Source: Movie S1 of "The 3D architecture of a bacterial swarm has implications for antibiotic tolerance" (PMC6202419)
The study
The authors examine how bacteria are arranged and move inside a dense, multilayered swarm of Serratia marcescens, a flagellated, rod-shaped bacterium (about 0.8 × 4 µm on swarm agar) that secretes the surfactant serrawettin. They track fluorescent cells in three dimensions and test chemotaxis mutants, a surfactant mutant and added antibiotics.

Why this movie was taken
It is a reference view of the edge of a wild-type colony, the region used in earlier two-dimensional swarm studies; the main experiments look about 100–400 µm behind the edge. It is a single phase-contrast view, with no fluorescent marker and no antibiotic mentioned. Swarms were grown on 0.5% agar with LB at 30 °C and viewed from above on the agar plate. The square image, with black bars at the sides, covers 100 × 100 µm. The movie plays in real time; no clock or scale bar is visible in the frames seen, and the frame interval for this movie is not stated.

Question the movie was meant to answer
How are the cells arranged at the edge of the swarm, and how do they and the edge behave over time?

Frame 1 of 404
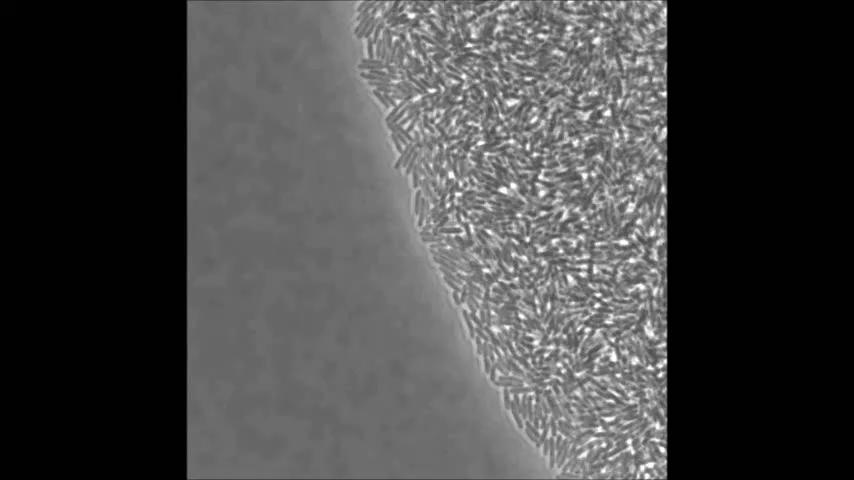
A *Serratia marcescens* swarm is a crowd of flagellated rods sharing a thin liquid film on soft agar. In swarming bacteria generally, rotating flagellar bundles push each cell, while collisions and flow from neighbours align them into short-lived rafts and swirls. Secreted serrawettin lowers surface tension so that the film, and the cells confined in it, can spread. Growth behind the front supplies more cells. This unperturbed wild-type view asks how that crowd is organised where it meets bare agar, and whether the border advances as cells move behind it.

At the start, the colony ends abruptly and no cells lie on the agar ahead, so the rods are probably held in by surface tension or by a film too thin to swim in. A narrow bright rim follows the border. It could be the meniscus, though phase contrast adds its own halo; a similar bright edge in another *S. marcescens* swarm was read as a film of liquid preceding the cells (PMC6299137). The cell border may therefore not be the liquid's outermost edge. The outermost cells are individually resolvable and lie side by side in small packets, some along the border and others pointing at it, which suggests a layer about one cell thick. Farther in, rods overlap and cross in a mottled texture, most likely because cells are stacked. Local alignment there spans only a few cell lengths, with no common direction. One still frame cannot show which cells are swimming.

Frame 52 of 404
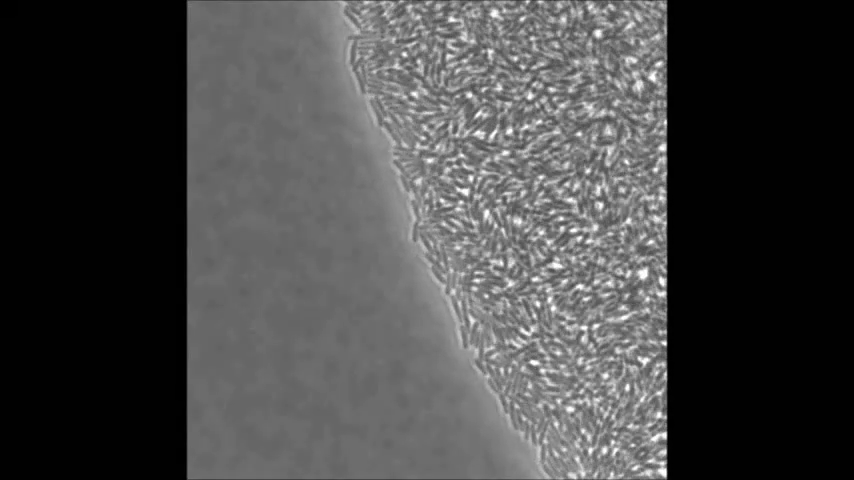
The interior cells are actively swimming, while the outermost cells are held back and the border creeps outward. Behind the edge, rods rearrange so fast that none can be followed between sampled frames. Aligned patches form and dissolve, including a raft pointing roughly toward the border partway through, which has broken up by the end. Growth is far too slow for this at real-time playback, so flagellar thrust, collisions and shared flow are the likely drivers.

Some edge packets, by contrast, stay recognisable across several sampled frames before they too are replaced. In *E. coli* swarms, cells at the margin also stall; here the thinning film probably presses rods against the agar and surface tension blocks their exit.

The border has moved unevenly, by about 1–3 µm, less than a cell length. Rods still fill the colony up to it and none lies beyond it, consistent with cells and liquid film advancing together. Whether cell pushing or fluid inflow drives the advance remains unresolved.

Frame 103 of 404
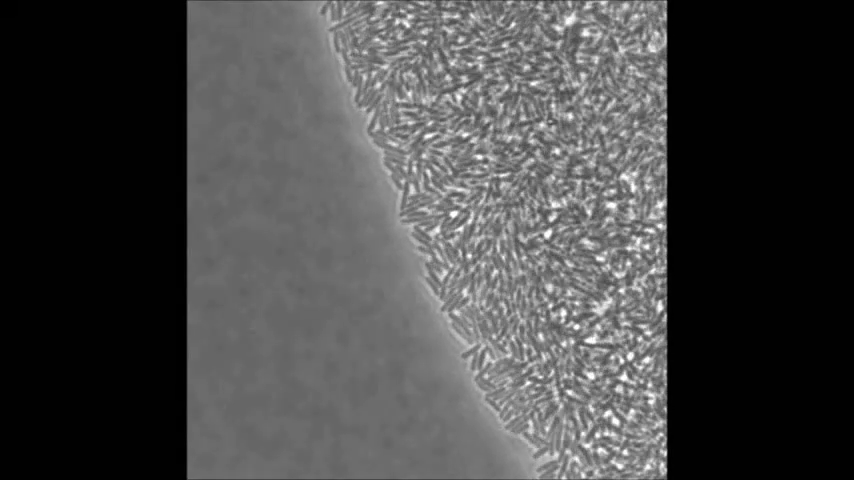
The swarm keeps advancing, but different stretches of its border move by different amounts: about 4–5 µm where it gains most and barely 1 µm where it gains least. Since cells fill the new ground right up to the border, the film and its rods still advance together. Where the front lags, a small splayed group of rods seems to persist through much of the interval, perhaps because the liquid edge is locally pinned on the agar.

Outermost rods also turn over. Many that lay along the border have given way to packets tilted or pointing outward, so the edge is not a fixed lining. Outward-facing cells may push on the meniscus, but flow or crowding could orient them too.

Behind the least advanced stretch, individually resolvable rods now occupy a wider band, suggesting local thinning toward a single layer, although focus could contribute. Farther in, curved aligned patches appear and vanish between sampled frames, so fast swimming has not produced a lasting common direction toward the border.

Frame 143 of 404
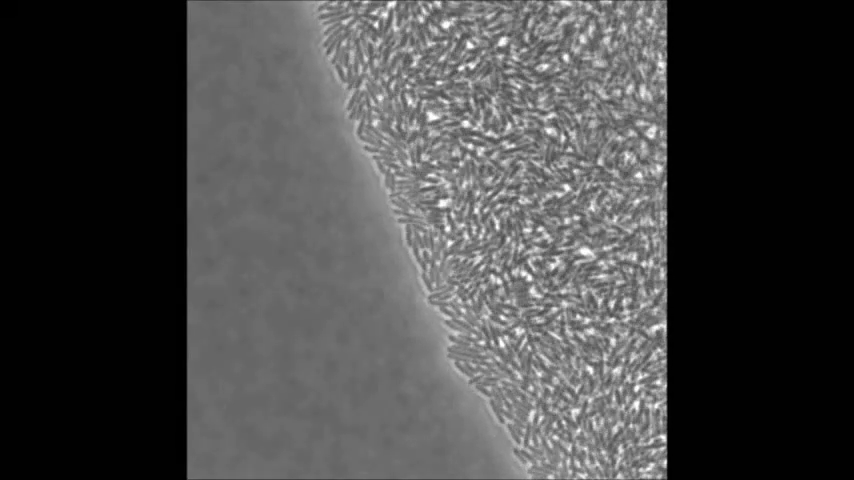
The advance has shifted to different parts of the border, so any local pinning is temporary. The place where a small splayed group of rods persisted has now moved outward by about 2–3 µm, among the larger gains, while other stretches gained only about 1 µm. One rod still jutted out there midway through the interval. By the end, several parallel rods pointing outward had replaced the group, and the border lay farther out. The liquid edge has probably slipped past a sticking point, with serrawettin lowering the tension that holds it. Whether the new packet pushed it or simply filled the freed space cannot be told.

Part of the wide band of resolvable rods behind this stretch has become mottled again, so the thinning noted earlier was probably transient, or partly focus.

Farther in, fan-shaped and curved rafts formed and broke up between sampled frames. This fast reshuffling can deliver cells to the edge without growth, but it still gives no lasting outward stream.

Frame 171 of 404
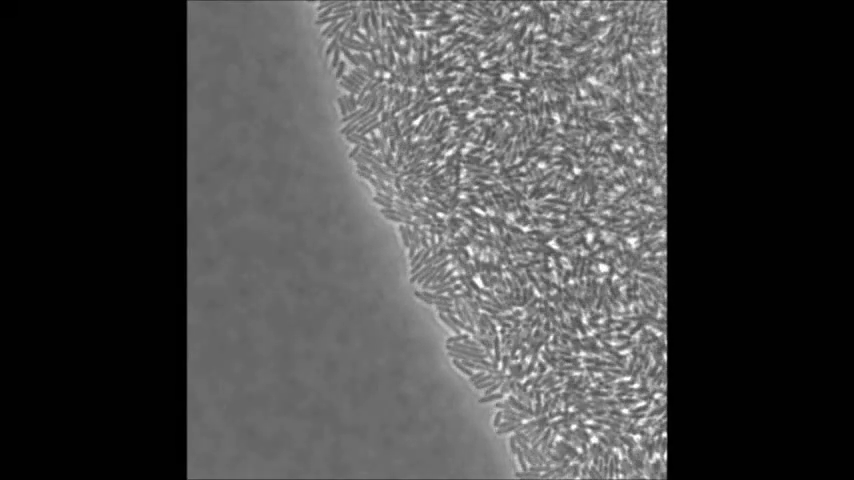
The edge cells are jamming into packets that outlast the swirls behind them, and the front still advances in separate steps. One packet of parallel rods facing roughly outward stays recognisable throughout the interval, yet its border gains less than about 1 µm. Outward alignment is therefore not enough to move the edge: these cells may be pushing against a meniscus they cannot shift, or be wedged in the thin film with little thrust reaching it.

The largest gains, about 2–3.5 µm, lie to one side of the packet, toward the middle of the border, where rods fill the new ground in tilted, side-by-side packets. On its other side the border stays almost still next to the packet and gains only about 1–2 µm farther along. The outline becomes more scalloped, as expected if the liquid edge is held at some points and slips between them. Some of these packets also last several sampled frames, so crowding and confinement probably lock neighbours together.

Deeper cells still re-form curved and fanned patches between sampled frames, without a lasting outward stream. The contrast supports slow, confined cells at the rim beside a freely swimming interior.

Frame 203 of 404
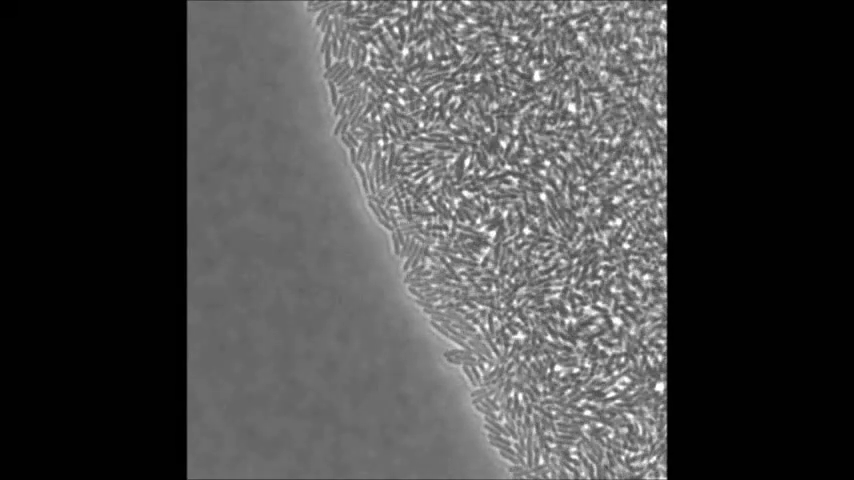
The front seems to be held at one place by the liquid edge rather than by the cells parked there. The long-lived packet of outward-facing rods stayed together for about half the interval. It then broke up, leaving a few jutting rods and then a tilted group, and a small pair juts out at the end. The border there still gained less than about 1 µm. The rods were therefore not permanently wedged, and local pinning on the agar now looks likelier, though new cells may simply have jammed in the same spot.

Just beyond this point, where the outline was notched, the border gained about 2–3 µm and tilted rods filled the gaps. Surface tension probably helps smooth such notches once the film slips forward.

Along another stretch, many outermost rods came to lie end to end along the border. A meniscus could turn cells that reach it sideways, so orientation here may be a result of confinement. Interior rafts keep re-forming without a shared direction.

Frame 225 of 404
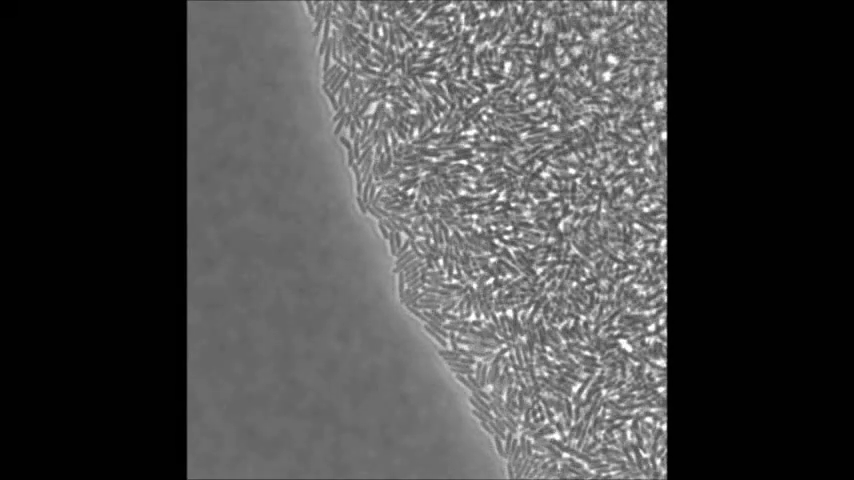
The rim now shows most clearly that cell packing and front movement are only loosely coupled. Near one end of the visible border, a packet of parallel rods stays almost in place throughout the interval, and the edge there barely moves. Behind it, swimmers repeatedly rebuild curved and fanned rafts, including one lying roughly across the front at the end. Close packing and a thin film probably trap these rim cells.

Midway along the border, by contrast, outward-splayed rods gather into a fan early on, and the front bulges there by about 2–3 µm. Here rods may be pushing the meniscus, but advancing liquid could equally draw them into the space.

The jutting pair has disappeared by mid-interval, and parallel rods then fill a smoother border, with a net gain of only about 1 µm at its former tip. This fits surface tension evening out the outline as neighbouring stretches catch up, with any pinning being weak or temporary. Nearby, many rods now lie nearly along the edge.

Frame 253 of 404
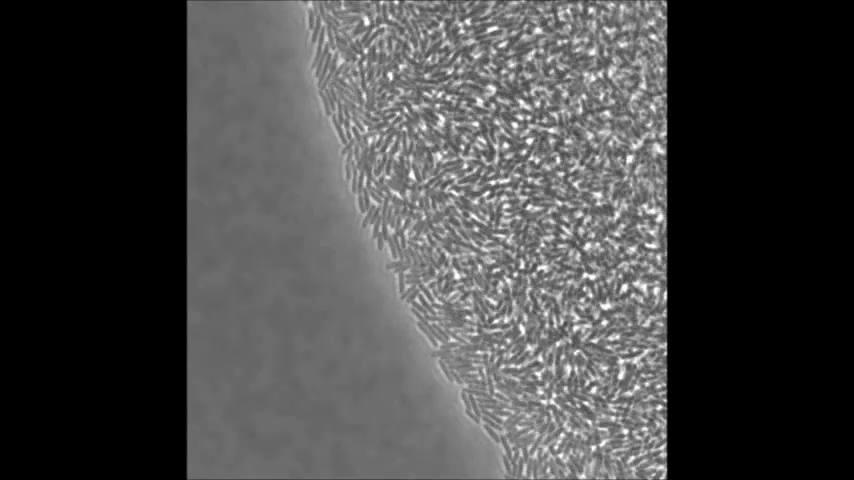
The swarm is levelling its front: a lagging stretch catches up with a stalled one, in keeping with surface tension straightening the outline. Midway along the border, a packet of parallel rods keeps its place for much of the interval while the edge around it barely moves. The neighbouring border advances by about 2–3 µm, and the notch between them gradually closes. Short rows of side-by-side rods occupy the notch as it shrinks. They may push the meniscus outward, or inflowing liquid may carry them in.

The packet loosens late, leaving mixed orientations and a jutting rod, yet its border still gains less than about 1 µm. Its breakup therefore did not release the front.

For part of the interval, swimmers form a curved, whorl-like patch just behind this packet, so vigorous rearrangement reaches within a few cell lengths of the held rim without driving an outward stream. The bright rim also softens, perhaps from a flatter meniscus but possibly focus drift, so the smallest gains are uncertain.

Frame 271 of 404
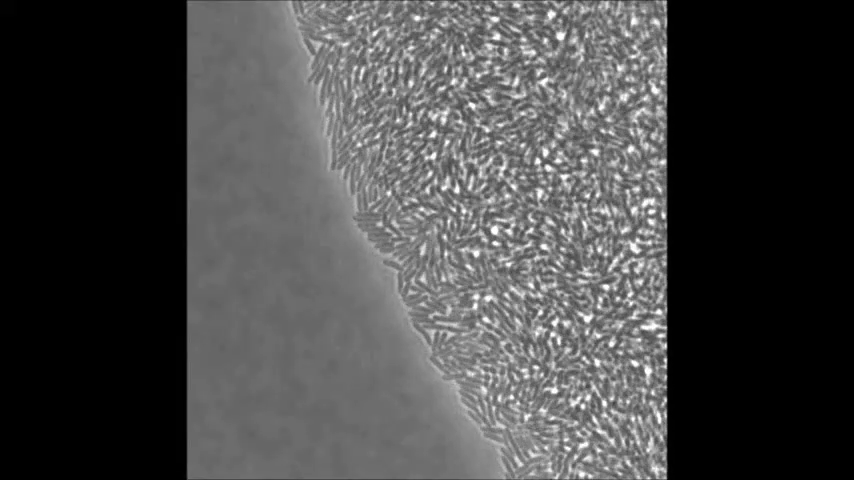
The advance is now concentrated along one half of the visible border while the other half lags, so the front is no longer levelling evenly. The leading half gained mostly 0.5–2.5 µm, about 1 µm on average, and rods filled the new ground. The lagging half gained only about 0.5 µm on average, with less than about 1 µm where the loosened packet had been. Rods there have been rearranged without freeing the front, which favours a locally held liquid edge over jammed cells.

Along the advancing half, many rim rods lie nearly parallel to the border, and by the end this alignment extends several cell widths inward. The meniscus probably turns the outermost cells and steric contact passes that orientation to neighbours, though flow along the edge could do the same. At the end of this stretch, a compact packet of outward-facing rods appears in the second half of the interval and persists, with only a modest local gain.

Deeper swimmers keep rebuilding short-lived rafts with no sustained outward stream.

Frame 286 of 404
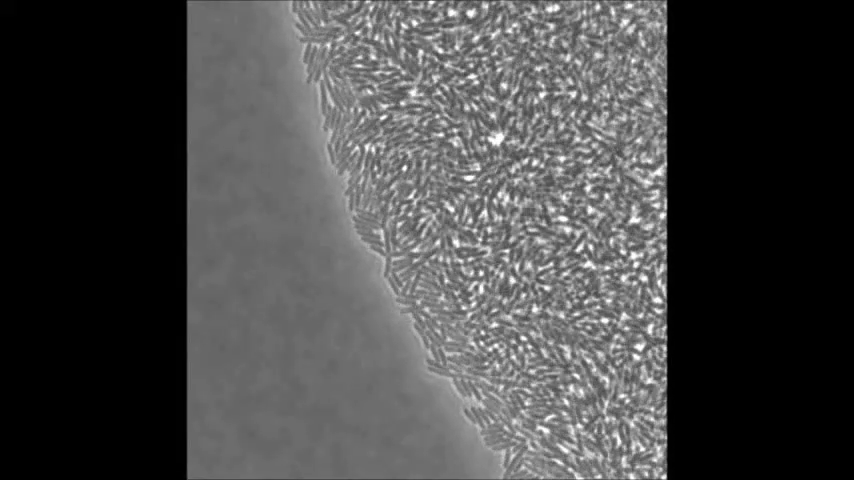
The swarm is slipping forward again along part of its recently lagging half, so that lag was temporary. The largest gain, about 2 µm, lies just beyond the compact packet of outward-facing rods. That packet keeps its place throughout, while the border at its tips moves less than about 1 µm. The recess beside it fills, and at the end several rods lie nearly end to end along the new border. Liquid has probably advanced beside a locally held point, with the meniscus turning arriving cells sideways, although rods sliding along the packet's flank could give the same pattern.

On the other half, most of the border gains only about 1 µm or less. The edge-parallel order that reached several cell widths inward has broken into tilted packets, with curved rafts crossing it just behind the rim. Any alignment imposed by the edge is therefore easily disrupted by incoming swimmers. One small rim packet still survives nearby, while deeper patches are rebuilt between sampled frames.

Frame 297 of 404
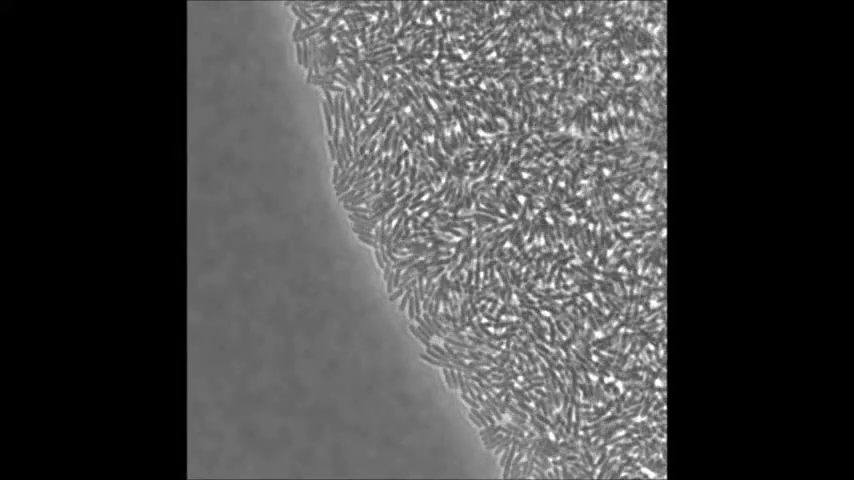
The swarm is filling a recess next to the long-lived packet of outward-facing rods, again advancing beside a held point. The border gains about 2 µm on the flank opposite the previous advance, and outward-tilted rods fan into the new ground. The packet survives most of the interval and ends thinner and more tilted, yet its tips still move less than about 1 µm. This pattern, now seen on both flanks, suits a liquid edge held locally and evened out by surface tension, although the fanned rods could also be pushing.

Next to this gain, rods line up along a smoother border late in the interval. Beyond the packet, an edge-parallel raft several cells deep forms early, then gives way to tilted groups by the end. Edge alignment therefore arises and decays within the same short interval, probably because incoming swimmers disturb it. Farther along, a few jutting rods persist with little advance, while interior rafts keep re-forming without an outward stream.

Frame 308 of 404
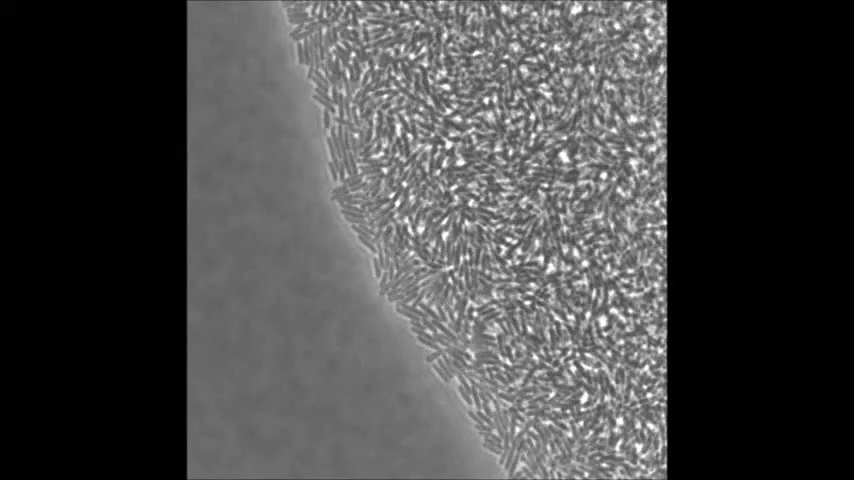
The swarm gains little ground here, mostly by filling shallow recesses, while its rim cells repack without freeing the slower points. Most of the border moves less than about 1 µm. Two stretches gain roughly 1–2 µm. In one, outward-tilted rods occupy a former step. In the other, a fan of rods pointing at the border forms early and then largely keeps its place. The fan may push the meniscus, or have been drawn in as liquid advanced.

Between these gains, a tilted rim packet survives throughout with almost no movement at its tips. Next to it, several rods regroup along the border late in the interval, so edge alignment can recover as well as decay. Elsewhere, jutting rods disappear without a net local gain, which again suggests that cell orientation does not by itself set the advance.

Deeper swimmers rebuild fans and curved rafts between frames only one or two apart, far faster than rim packets change, still without an outward stream.

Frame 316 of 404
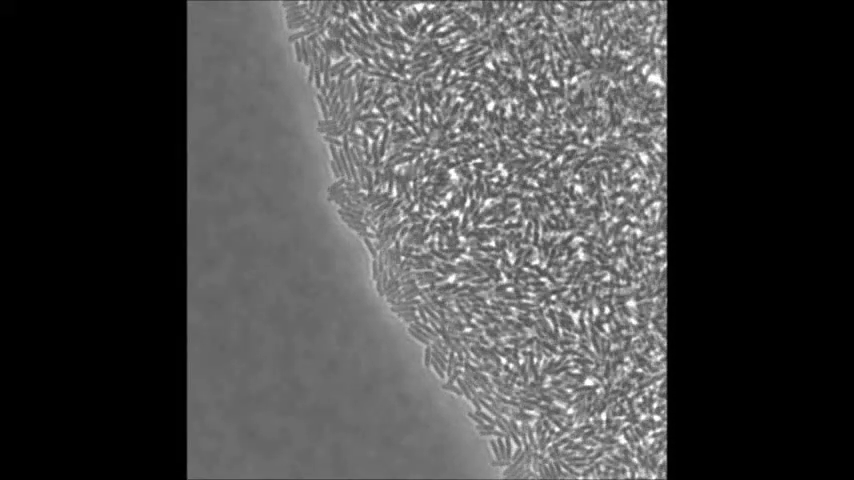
The front creeps on at about its usual pace over this short interval, with the gain scattered in small local steps while the interior stays fully active. The border advances about 0.4 µm on average in eight frames, no slower per frame than in most earlier intervals, and the clearest local gains are only about 1–1.5 µm. So little movement here reflects the short interval, not a stall.

At one of these places, a few rods turn across the border just beyond a packet of rods lying along it. That packet survives throughout, so neighbouring rim groups can turn over independently. Next to it, a jutting, fanned cluster also persists and creeps outward by about 1 µm or less; its cells may be pushing, or may be held in a slowly advancing pocket of liquid.

The fan that had pointed at the border midway along becomes more edge-parallel by the end, with little local gain. Confinement by the meniscus probably turns its cells, but incoming swimmers could too. Deeper rafts re-form between sampled frames; a broad patch roughly facing the border late on has not yet produced a matching advance.

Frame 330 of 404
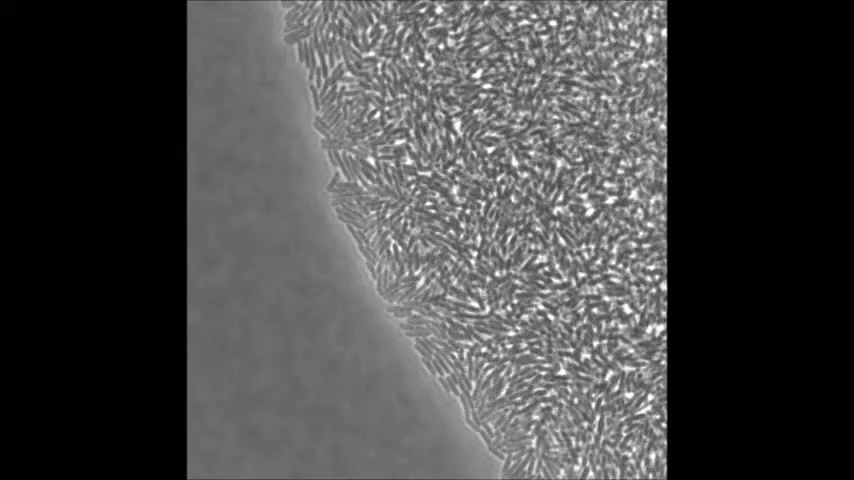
The swarm directs a large curved raft toward its rim, yet within this interval the border there gains only about 1 µm or less, no more than other stretches. From about mid-interval, rods fan out behind one end of the visible border. The arch they form is still recognisable at the end, outlasting most deeper patches. Between the arch and the agar, the outermost rods have come to lie nearly end to end along a smoother edge. The meniscus and pressure from behind probably turn them sideways, and this lining may take up some of the push, though flow along the rim could also align them.

Elsewhere, gains reach about 1–1.5 µm, mainly where shallow steps fill with tilted or outward-facing rods, so the front as a whole keeps its pace. The jutting, fanned cluster survives most of the interval, then rearranges into a raised rod beside an outward-facing packet. Its tips stay almost in place, which again favours a locally held liquid edge over permanently jammed cells.

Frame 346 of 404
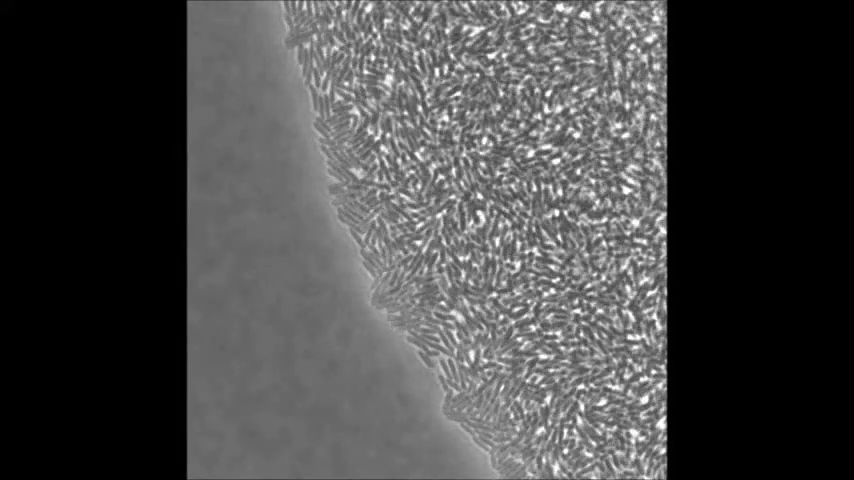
The swarm is now pushing out two separate bulges while the border between them stays nearly still. The larger one, about 3–3.5 µm, arises where the curved raft had formed behind an edge-parallel lining. That lining breaks up early. Rods converge on the bulge as it grows, mostly by about two-thirds through the interval, while others lie along its flank. The order of events, raft first and bulge afterwards, fits pressure from the raft displacing the lining and pushing the meniscus, but an inflow of liquid could have done both, and one sequence cannot show cause.

Midway along the border, a second packet of slanted rods gathers in a smaller bulge, gaining about 2 µm. Pale, individually resolvable rods in both suggest a thin layer spreading as cells arrive.

Elsewhere, the jutting packet regroups with its tips nearly fixed. The front is again roughened by local slips, and deeper swimmers keep reshuffling without a common outward stream.

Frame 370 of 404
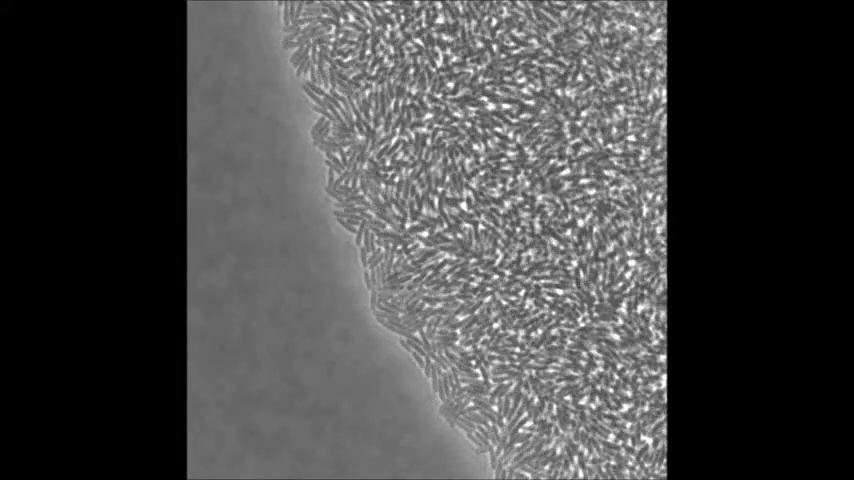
The swarm is levelling its front again: the recess between the two earlier bulges catches up while both bulge tips nearly stop. The stalled stretch between them gains about 1.5–2 µm, whereas the tips move less than about 1 µm. Surface tension probably favours filling a concave stretch once liquid and cells reach it. Early on, rods there lie nearly end to end along the border, so the advance did not need outward-pointing cells. Sliding rods or liquid flowing along the edge could supply it.

The midway bulge keeps its place but changes inside. Slanted rods first splay into a fan, then outer rods wrap around its rounded flank, probably turned by the meniscus. The larger bulge's packet also regroups with little gain at its tip, so the earlier burst has not become steady advance.

Near one end of the border, a crossed rim packet lasts most of the interval, then loosens without freeing the edge. Deeper rods reshuffle throughout; many point roughly toward the border late on, with no matching surge yet.

